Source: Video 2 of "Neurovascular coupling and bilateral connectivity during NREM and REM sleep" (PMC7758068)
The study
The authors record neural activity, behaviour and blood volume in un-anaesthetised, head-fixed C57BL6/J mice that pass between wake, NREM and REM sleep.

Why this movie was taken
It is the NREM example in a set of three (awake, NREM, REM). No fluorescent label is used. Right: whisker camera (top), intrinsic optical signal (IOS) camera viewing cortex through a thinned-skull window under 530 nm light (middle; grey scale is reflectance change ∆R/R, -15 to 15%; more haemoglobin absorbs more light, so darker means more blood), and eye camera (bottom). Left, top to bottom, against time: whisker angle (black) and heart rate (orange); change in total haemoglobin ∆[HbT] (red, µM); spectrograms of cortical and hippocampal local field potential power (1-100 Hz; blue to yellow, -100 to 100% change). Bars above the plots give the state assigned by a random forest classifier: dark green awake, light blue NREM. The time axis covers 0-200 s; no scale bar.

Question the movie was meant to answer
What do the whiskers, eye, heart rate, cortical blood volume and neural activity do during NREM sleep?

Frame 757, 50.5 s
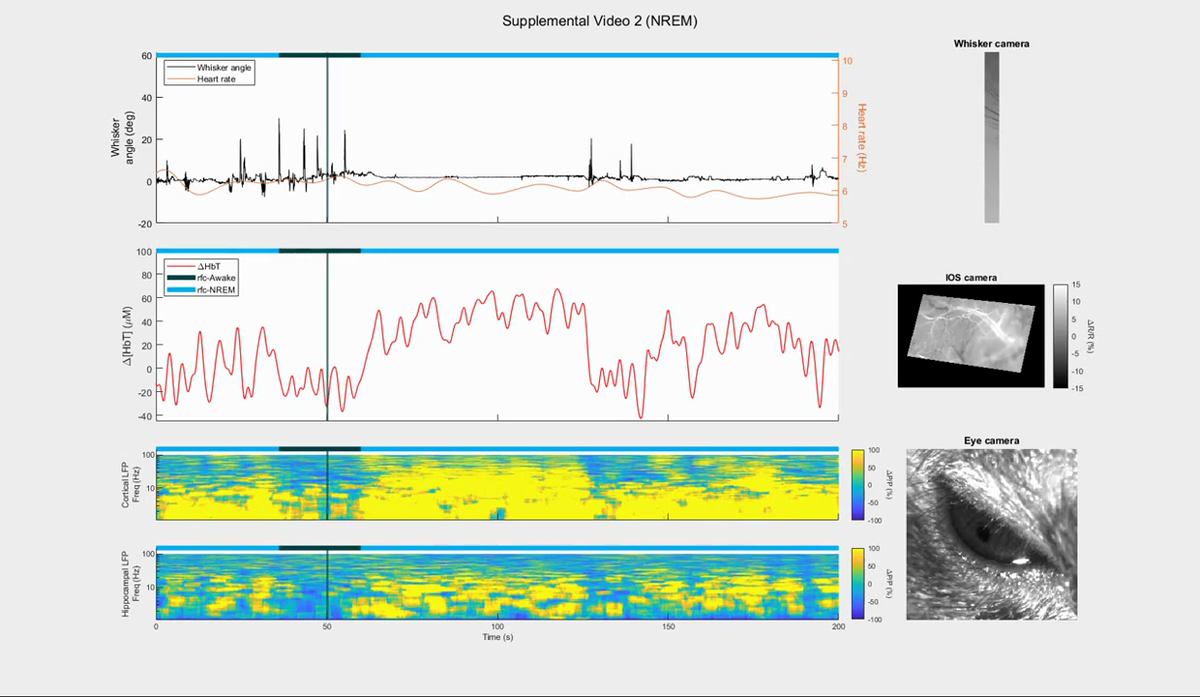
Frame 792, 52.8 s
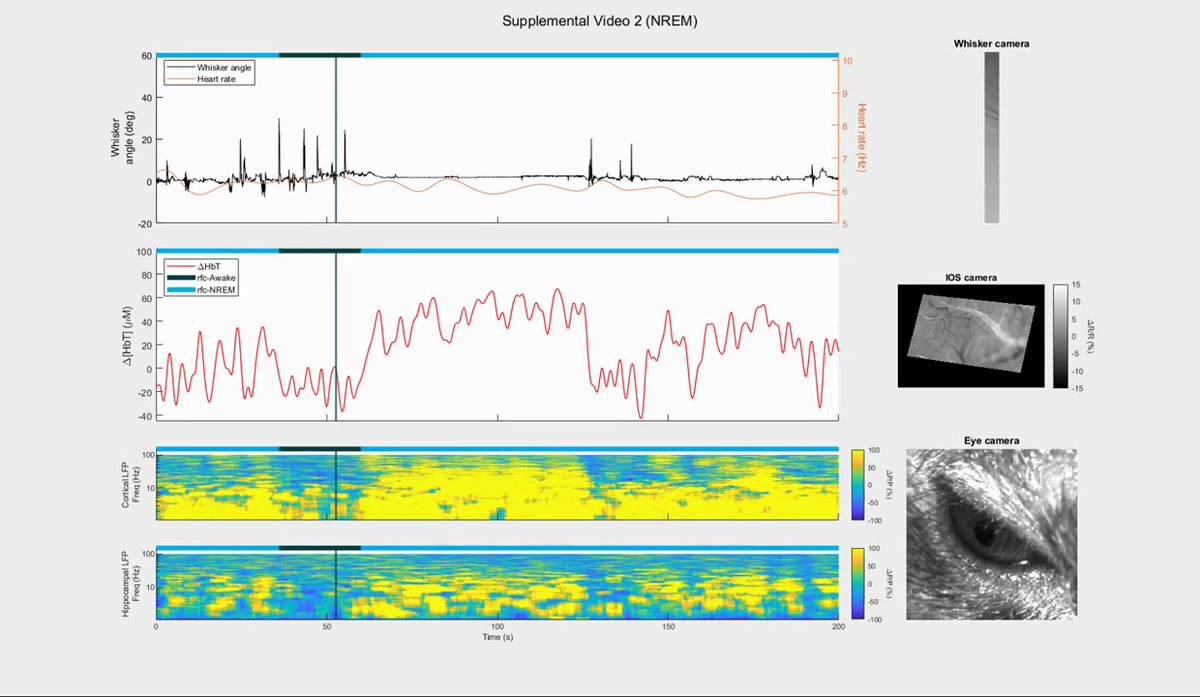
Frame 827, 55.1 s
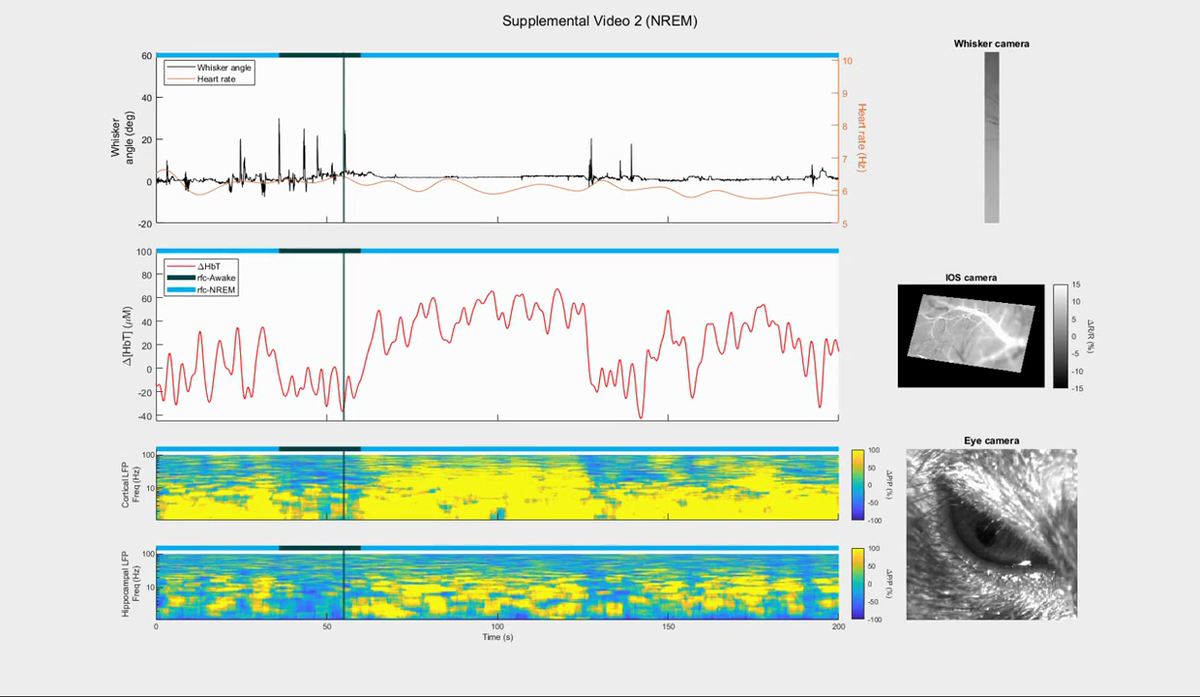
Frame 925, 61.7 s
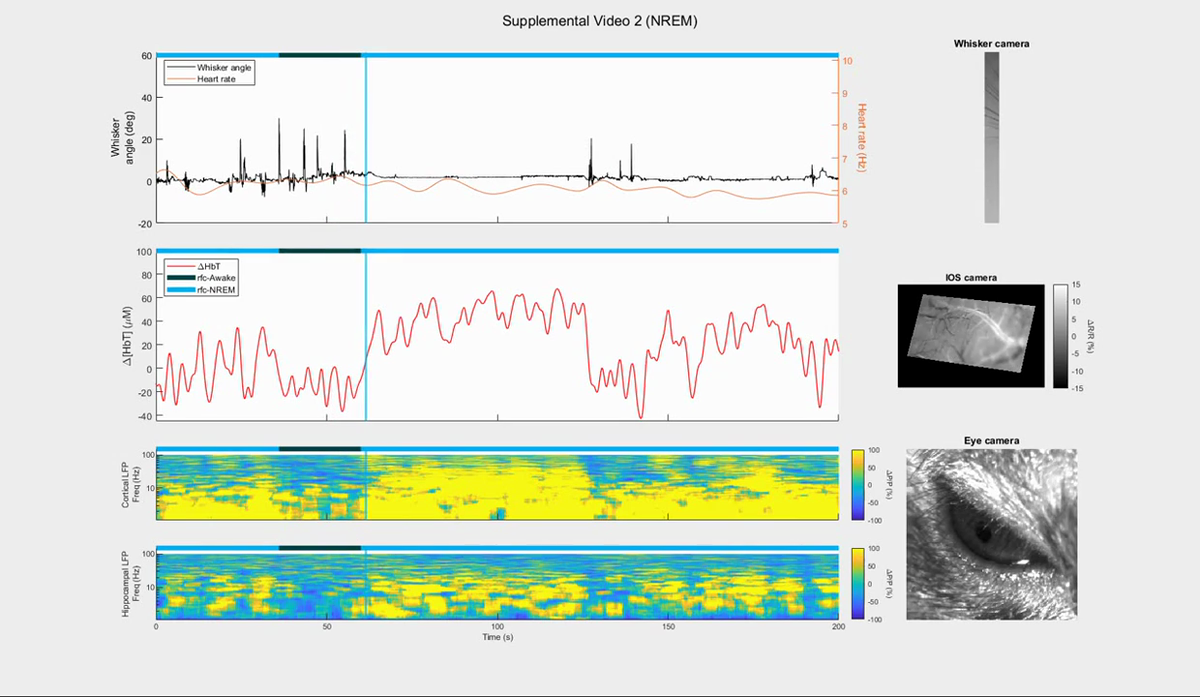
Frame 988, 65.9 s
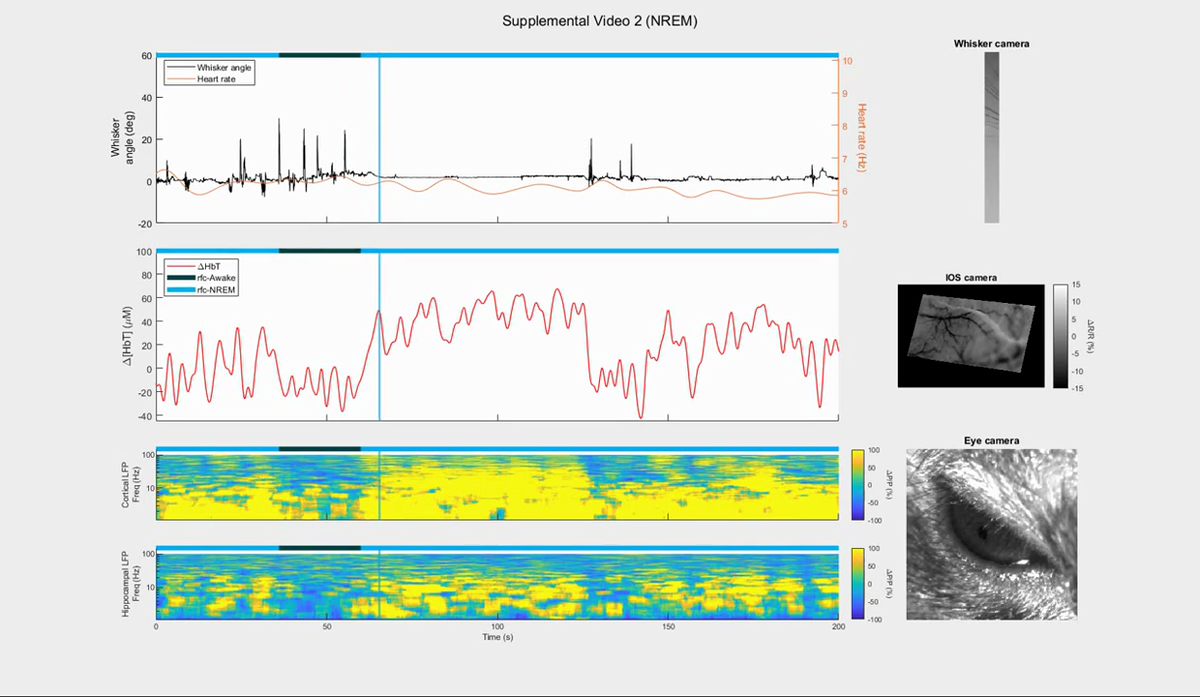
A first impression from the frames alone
The phase between pupil and blood volume changes with state: filling accompanies pupil pulses in wake-like states, emptying accompanies them in NREM. Seen: in waking, the pupil is widest around small blood-volume peaks (44.5, 48.3 and 52.8 s) and emptying follows. A similar pattern recurs at 128-140 s. In sleep, pupil widening goes directly with emptying. Inference: in the wake-like state a fast dilating drive (brief movement or neural activity) may be added ahead of the slower constricting one, whereas in NREM the constriction acts alone because the vessels start dilated. A baseline-dependent response is an alternative: already narrow arteries can fill, full arteries can only empty.

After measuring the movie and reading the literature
Pupil pulses: blood volume fills or empties
In one NREM movie of one mouse, brief pupil widenings came with a rise in brain blood volume when volume was low and a fall when it was high, in sleep-labelled and wake-labelled stretches alike, but the rule failed in the active-waking and REM movies, and state-dependent pupil–blood coupling is already published.

What counts against the conclusion comes first. Starting blood volume sorts the pulses of this NREM movie but is not a general rule. From higher volumes, only 8 of 25 pulses in the awake movie, 4 of 19 in REM and 0 of 2 in video 3 NREM were falls. Other animals and interventions could not be tested.

The reader's events are real. In the waking bout four pupil pulses peak 0.2-0.4 s before a volume peak, then volume falls; four NREM-labelled pulses accompany falls of 24-49 uM. A clean division by label is not there. One of 5 awake-labelled pulses falls, and 4 of 12 NREM-labelled pulses rise. A negative lobe 0.7-2.0 s after the pupil appears in 6 of 8 tested stretches, including waking, NREM and quiet wake, but not active waking or REM.

Within this movie, 17 of 17 automatically detected pulses follow starting volume: 8 of 8 rise from below -5 uM and 9 of 9 fall from above, in both labels. The cut was chosen afterwards; 14 to 16 of 17 fit at other cuts. The slope exceeds random timing (p=0.003), more weakly with an independent earlier baseline (p=0.043). The rise from low volume alone does not exceed an ongoing rhythm (p=0.19). Cortical LFP also adds to volume, and low-volume NREM-labelled pulses may be microarousals under 5 s scoring. The later trough in the wake bout, 1.9 against 1.4 s, is within timing uncertainty, and emptying followed 5 of 5 awake but 6 of 12 NREM pulses, as the reader suggested.

The mechanism is inferred. A short filling followed by emptying after a brief whisk is plotted in the source paper, and 3 of 5 whisks in the bout show that timing. Yet all 4 low-volume pulses without a digitised whisk also fill, so whisking is not established as the cause. Constriction on arousal from full vessels agrees with Fig 4 and with microarousals.

Thus the reader's baseline alternative fits this movie, while state-dependent sign is the better account across the three movies. The source figures viewed, including an awake example, do not plot pupil phase. A later paper from the same laboratory does address it; it could not be opened, but PMC11209646 quotes its negative awake correlation at 1.3 s and state-dependent sign. The phenomenon is known. What may remain is whether vessel filling accounts for part of it during NREM and brief wakings.

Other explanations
1. State-dependent coupling (the reader's idea in general form), about 25% for this movie and the better account across movies. For: sign positive in active waking (r0 0.55) and weakly so in REM (0.20) at high volume, where volume predicts falls; later trough in the wake bout; NREM kernel predicts the wake bout poorly (0.32); post-pulse fall 5 of 5 awake against 6 of 12 NREM. Against, in this movie: the same kernel predicts 127-142 s (0.85) and video 3 2-15 s (0.66); low-start pulses agree across labels; label t=1.7 with volume and LFP.

2. Ongoing vasomotion, rebound and pulse spacing, about 20%. For: HbT period 4.0 s in the wake bout, so a trough at 2 s puts a peak near the pupil peak; low-volume rise alone p=0.19; videos 1 and 3 slopes equal their null. Against: main-movie slope p=0.003 and high-volume falls p=0.006 exceed it.

3. Timing artefact, about 5%. For: IOS lag up to 0.5 s. Against: several whisker- and eye-camera changes coincide with trace whisks within 0.4 s; too small to reverse the large falls.

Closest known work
Nearest opened: PMC11209646. Awake mice: positive pupil-hemodynamic correlation near zero lag in some areas, negative with pupil leading by about 1 s in others. It quotes Turner, Gheres & Drew 2023 for awake mouse somatosensory cortex: -0.37 +- 0.25 at 1.3 s, sign and degree state dependent. Same: negative lobe at about 1 s and state-dependent sign. Differs: no sleep in its own data.

Turner, Gheres & Drew 2023, J Neurosci 43:949 (PMC9908322): same lab and signals; tried, not in the open collection, NOT opened. Whether it matches starting volume is unknown.

PMC9941497 (opened): arterioles constrict in NREM microarousals; no pupil passage returned.

PMC7758068 (source, read by keyword): biphasic brief-whisk response; emptying at awakening.

PMC11785022 (opened): measures pupil; no pupil-HbT phase in the passages read.

Left as possibly new: only whether starting volume explains part of the state dependence within NREM and brief wakings.

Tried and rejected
Starting volume as a general rule across states: failed in videos 1 and 3, so my first wording was narrowed. Whisking as sole cause of filling: 4 of 4 low-volume pulses without a digitised whisk also fill. One linear pupil-to-HbT kernel: fails in the wake bout (0.32) and active awake (-0.33). Zero-lag correlation as a phase measure: too variable under shift. Cursor timing detector failed. Trace digitising before 30 s was spoiled by the legend; whisks re-read in a check. Pupil area in deep NREM and during eye or lid movement in video 1 is unreliable.

Could not be run: other animals, EMG, original-rate data, any intervention.

